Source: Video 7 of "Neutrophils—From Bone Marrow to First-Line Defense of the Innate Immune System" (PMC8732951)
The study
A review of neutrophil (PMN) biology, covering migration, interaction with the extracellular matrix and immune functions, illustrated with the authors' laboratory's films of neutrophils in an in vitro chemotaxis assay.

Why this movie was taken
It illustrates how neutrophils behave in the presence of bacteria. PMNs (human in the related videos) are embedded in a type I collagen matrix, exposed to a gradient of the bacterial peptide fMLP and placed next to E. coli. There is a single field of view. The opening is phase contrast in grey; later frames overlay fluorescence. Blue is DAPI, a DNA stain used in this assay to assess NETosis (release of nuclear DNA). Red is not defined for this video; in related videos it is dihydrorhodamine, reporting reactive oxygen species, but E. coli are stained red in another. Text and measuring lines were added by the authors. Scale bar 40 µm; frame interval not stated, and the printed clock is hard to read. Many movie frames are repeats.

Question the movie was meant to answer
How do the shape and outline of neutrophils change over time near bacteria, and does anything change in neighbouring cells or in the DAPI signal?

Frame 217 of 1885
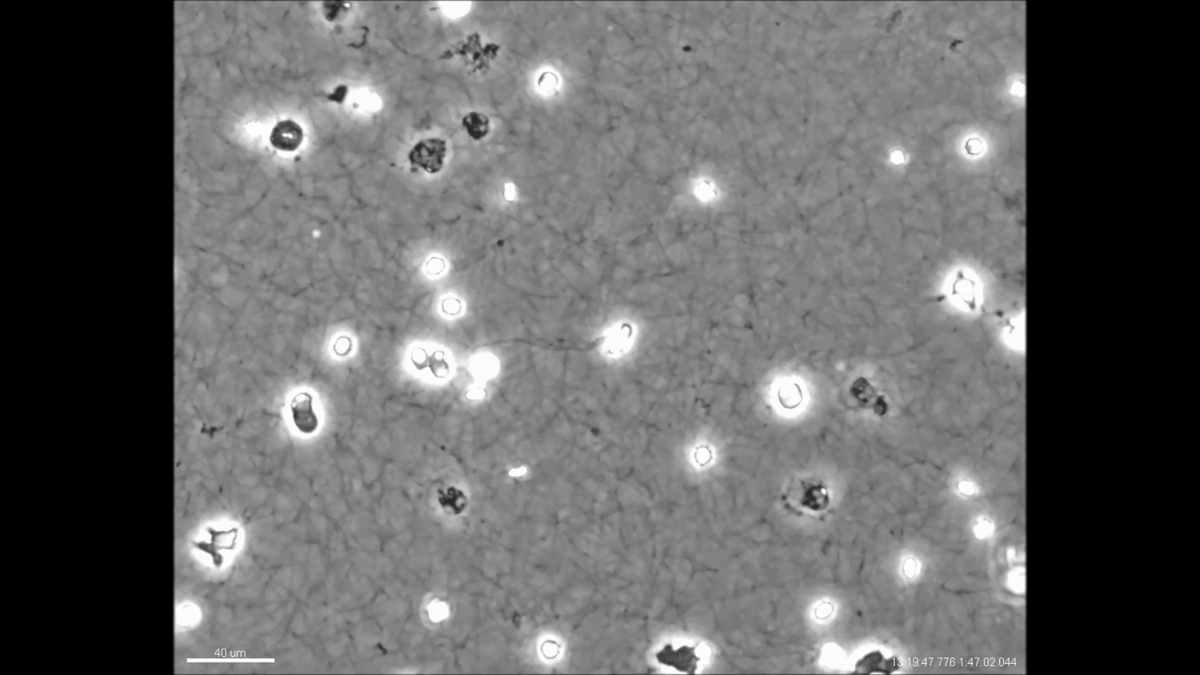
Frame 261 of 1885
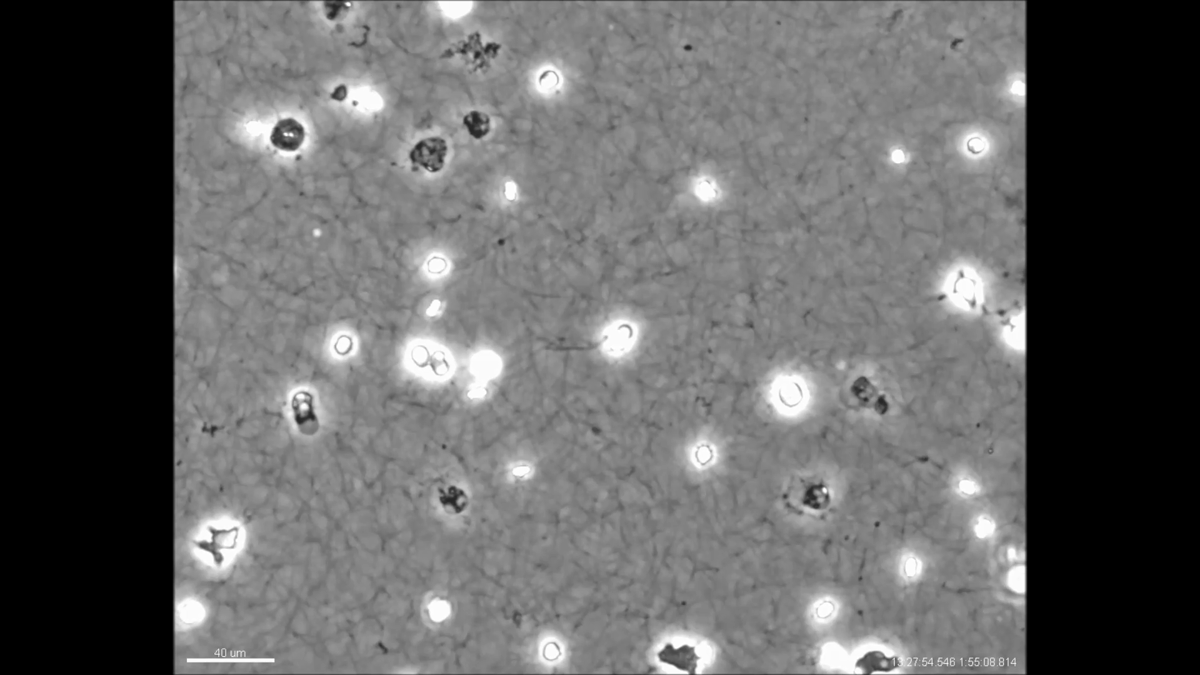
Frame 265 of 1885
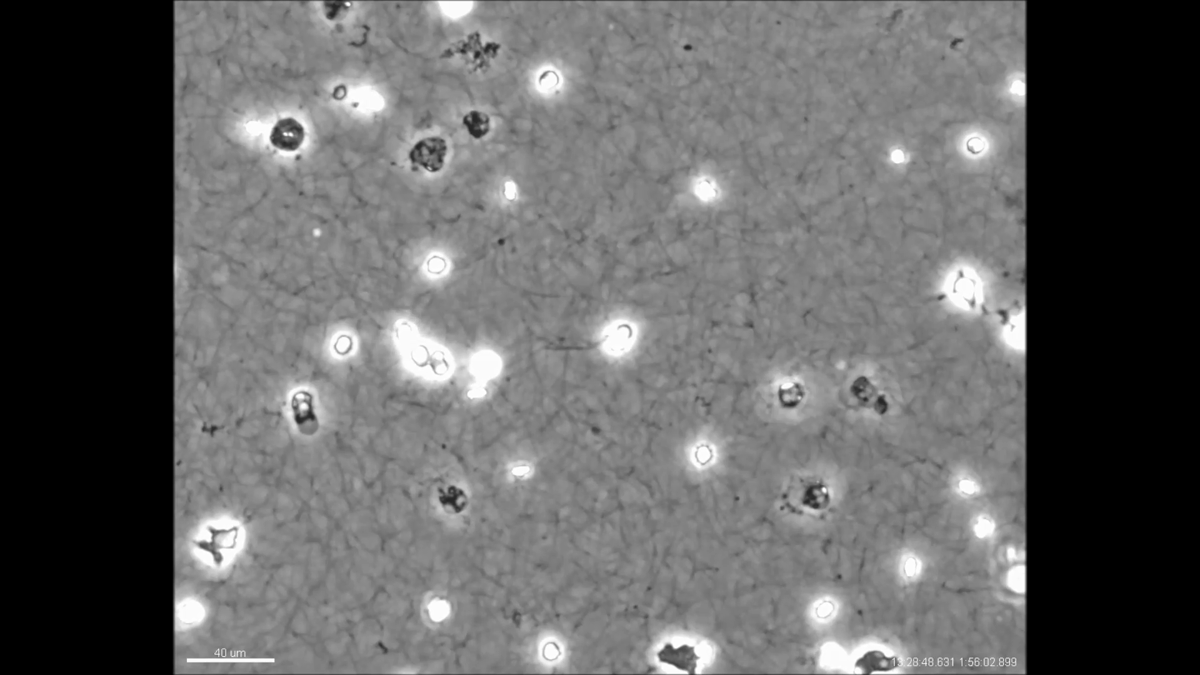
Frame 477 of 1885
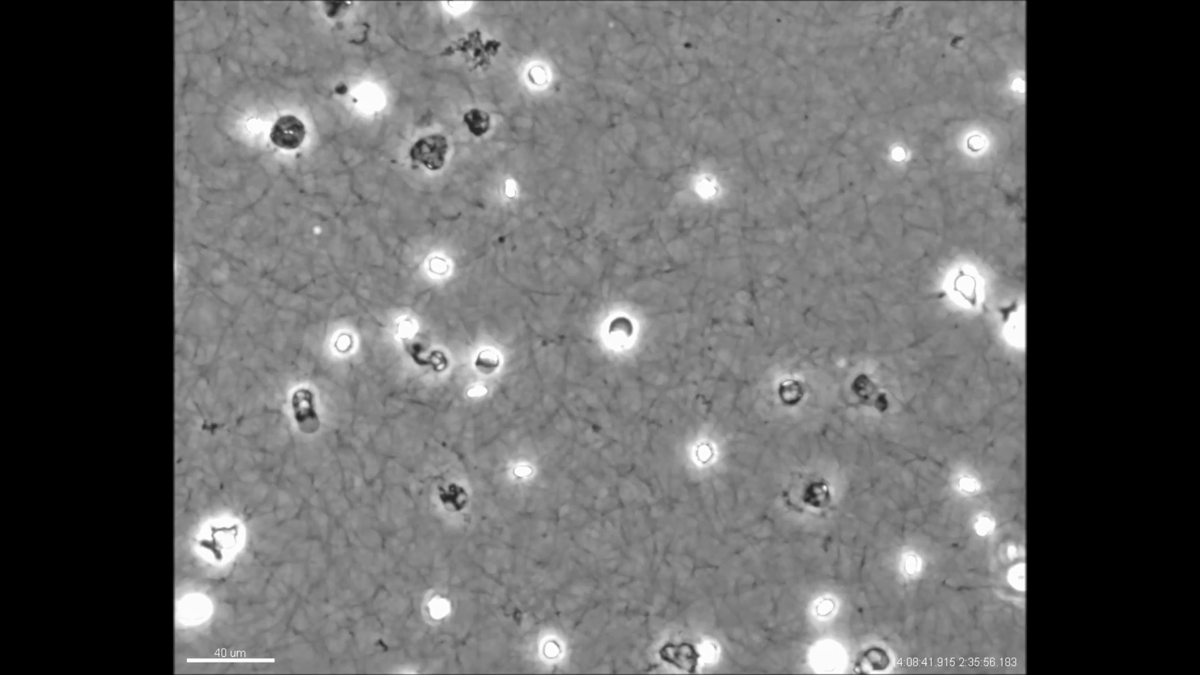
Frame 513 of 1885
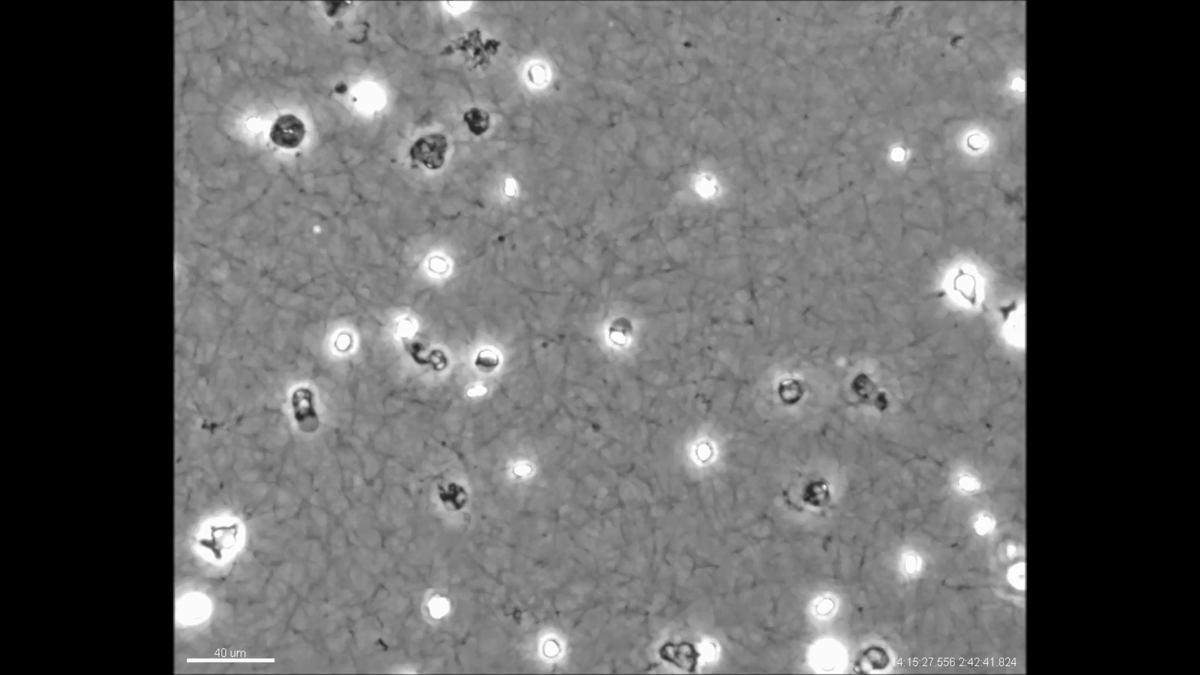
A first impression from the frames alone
A neutrophil stalls for about an hour in the dark, haloed, faintly DAPI-positive state without collapsing. Seen: this cell rounds at about 1 h 33 min, then becomes a dark disc with a bright centre that splits into two spots. In the enlarged clip it gains only a weak DAPI tint. The notes predicted imminent rupture, but the opening clip shows almost the same dark, haloed disc with two bright spots from frame 193 (about 1 h 42 min) to frame 513 (about 2 h 43 min). Most neighbours pass from smooth to collapsed within minutes to tens of minutes. Inference: the cell may occupy a separate end state, such as limited permeability with a retained boundary, membrane repair, or a stiffened, cross-linked cell. NETosis or lysis may therefore be arrestable late. Alternatively, it leaked silently when it darkened, and the halo is only optical.

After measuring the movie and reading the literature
A dying neutrophil seems to leak, not burst
One rounded neutrophil near bacteria stayed dark and unburst for about an hour, and while DNA dye could be followed it was slowly taking the dye up, much as some cells do in two of the laboratory's films without bacteria, so a slow leak is more likely than a halted death.

The test that would settle this cannot be run: the flagged cell has no DAPI record after about 1 h 45 min, and the films carry no markers of repair, retention or type of death.

What is seen is clear. The cell rounds at about 1 h 33 min, becomes a dark disc by about 1 h 42 min, and is still unburst at 2 h 43 min. It is not frozen: it swells from 27.5 to 32.3 pixels, its halo falls by about a quarter above background, and its bright centre fades, all smoothly. Its DAPI turns positive at about 1 h 38 min and is still climbing when the clip ends, at about 7% of a burst neighbour's summed blue. A neighbour that did rupture shows what the target lacks: one abrupt change in phase, with DAPI at the same clock time in another clip. So the faint tint is a rise cut short by the edit, not a measured plateau.

Other films show that cells can take up the dye in place. In Video 4, of 21 cells whose onset was visible, 8 filled within 9 minutes and spread to at least 439 pixels. The other 13 stayed below 262 pixels, 8 of them taking 40 to 77 minutes and 5 taking 12 to 25. In Video 5, 1 of 4 cells took about 33 minutes.

Several measurements go against a simple story. The intermediate cells mean that rise times form a continuum. In the target's own film, 0 of 7 onsets in clip 3 took 40 minutes, the slowest being 14.6 and unfinished. Blue in many Video 4 cells peaks and fades together late on, so display or illumination changes affect the end of those curves. The target's frame-to-frame differences are too noisy to exclude a small step.

I therefore commit to a slow, non-expanding leak at about 70% for this one cell. A hidden later rupture stands at about 15%, late arrest or repair at about 10%. The reader's 'limited permeability with a retained boundary' is favoured; arrest has no positive support.

The source paper does not mention the cell, and Figure 7B gives only explosive rupture in under 15 seconds. Neubert and colleagues, the nearest paper opened, already describe a long rounded wait before rupture, and slow dye entry into dying cells is general knowledge. A paper on permeabilisation during NETosis could not be opened. What is left is practical: in this assay some blue cells may have leaked rather than released nets.

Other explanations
1. Late arrest, membrane repair or a cross-linked cell (the reader's idea): about 10%. For: no collapse in an hour. Against: DAPI was rising when last seen and phase contrast kept changing. It cannot be excluded after 1:45, since DAPI is unseen. Late fading of blue in Video 4 is shared with burst and already blue cells, so it is not evidence of resealing.
2. Ordinary rupture after 1:45, masked by the bright out-of-focus object beside it: about 15%. For: no DAPI record then; neighbours ruptured in this period. Against: a neighbour's rupture was an obvious phase step, while the target's diameter and halo change smoothly.
3. Purely optical or display effect: about 5%. For: the nearby bright object inflates the halo; fading of the red overlay explains the first part of the blue-minus-green rise. Against: blue becomes positive inside the disc only, with background near -1.
Weak-pore NETosis, secondary necrosis and plain necrosis all fit the leading explanation and cannot be separated here.

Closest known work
Nearest paper opened: PMC6138659 (Neubert 2018, passages read). Same: human neutrophils round up with chromatin filling the cell and wait before rupture (mean t1 56, t2 82, t3 116 min), so an unburst rounded hour is ordinary; onset of swelling is a point of no return. Differs: rupture ends that wait; the passages read describe no slow dye entry without expansion. Left as new: only the observation that some DAPI-positive cells in these films fill slowly in place.
PMC8589351 (same laboratory, passages read): DAPI assay with half-maximal NETosis time; no kinetic classes in the passages read.
PMC7448108 (same kind of assay, passages read): nuclei swell and membranes burst; no slow class in the passages read.
PMC7132277 (Thiam 2020): could not be opened; memory of membrane permeabilisation before rupture is an untested lead. Its reply PMC7502743 seen in search results only.
PMC8773682, PMC13012954, PMC5423591: titles and openings only.
Gradual dye entry in secondary necrosis is established general knowledge.

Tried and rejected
Target's DAPI in clip 3: just outside the field. First disc segmentation was misplaced, redone. Fixed-template tracking in Video 4 drifted, redone with object tracking. The first Video 4 sample was seeded at frame 257 and suggested two clean classes (7 step, 4 clear slow); the later, wider sample (24 tracks, less 1 duplicate and 2 already blue) added 12 to 25 min cells, so the clean two-class claim was dropped. Seeding at frame 330 is still not wholly unbiased: faded or later cells are missed, some tracks begin with blue already present (v0 up to 42), and two weak cells reach only 20 and 27. The claim that no analogue ever stopped or reversed was dropped because of the shared late fading. The claim that slow filling occurs with bacteria was narrowed to this one censored cell. The protrusion cell darkened late in clip 3 with little or no blue (10 or less), so darkening can precede DAPI.

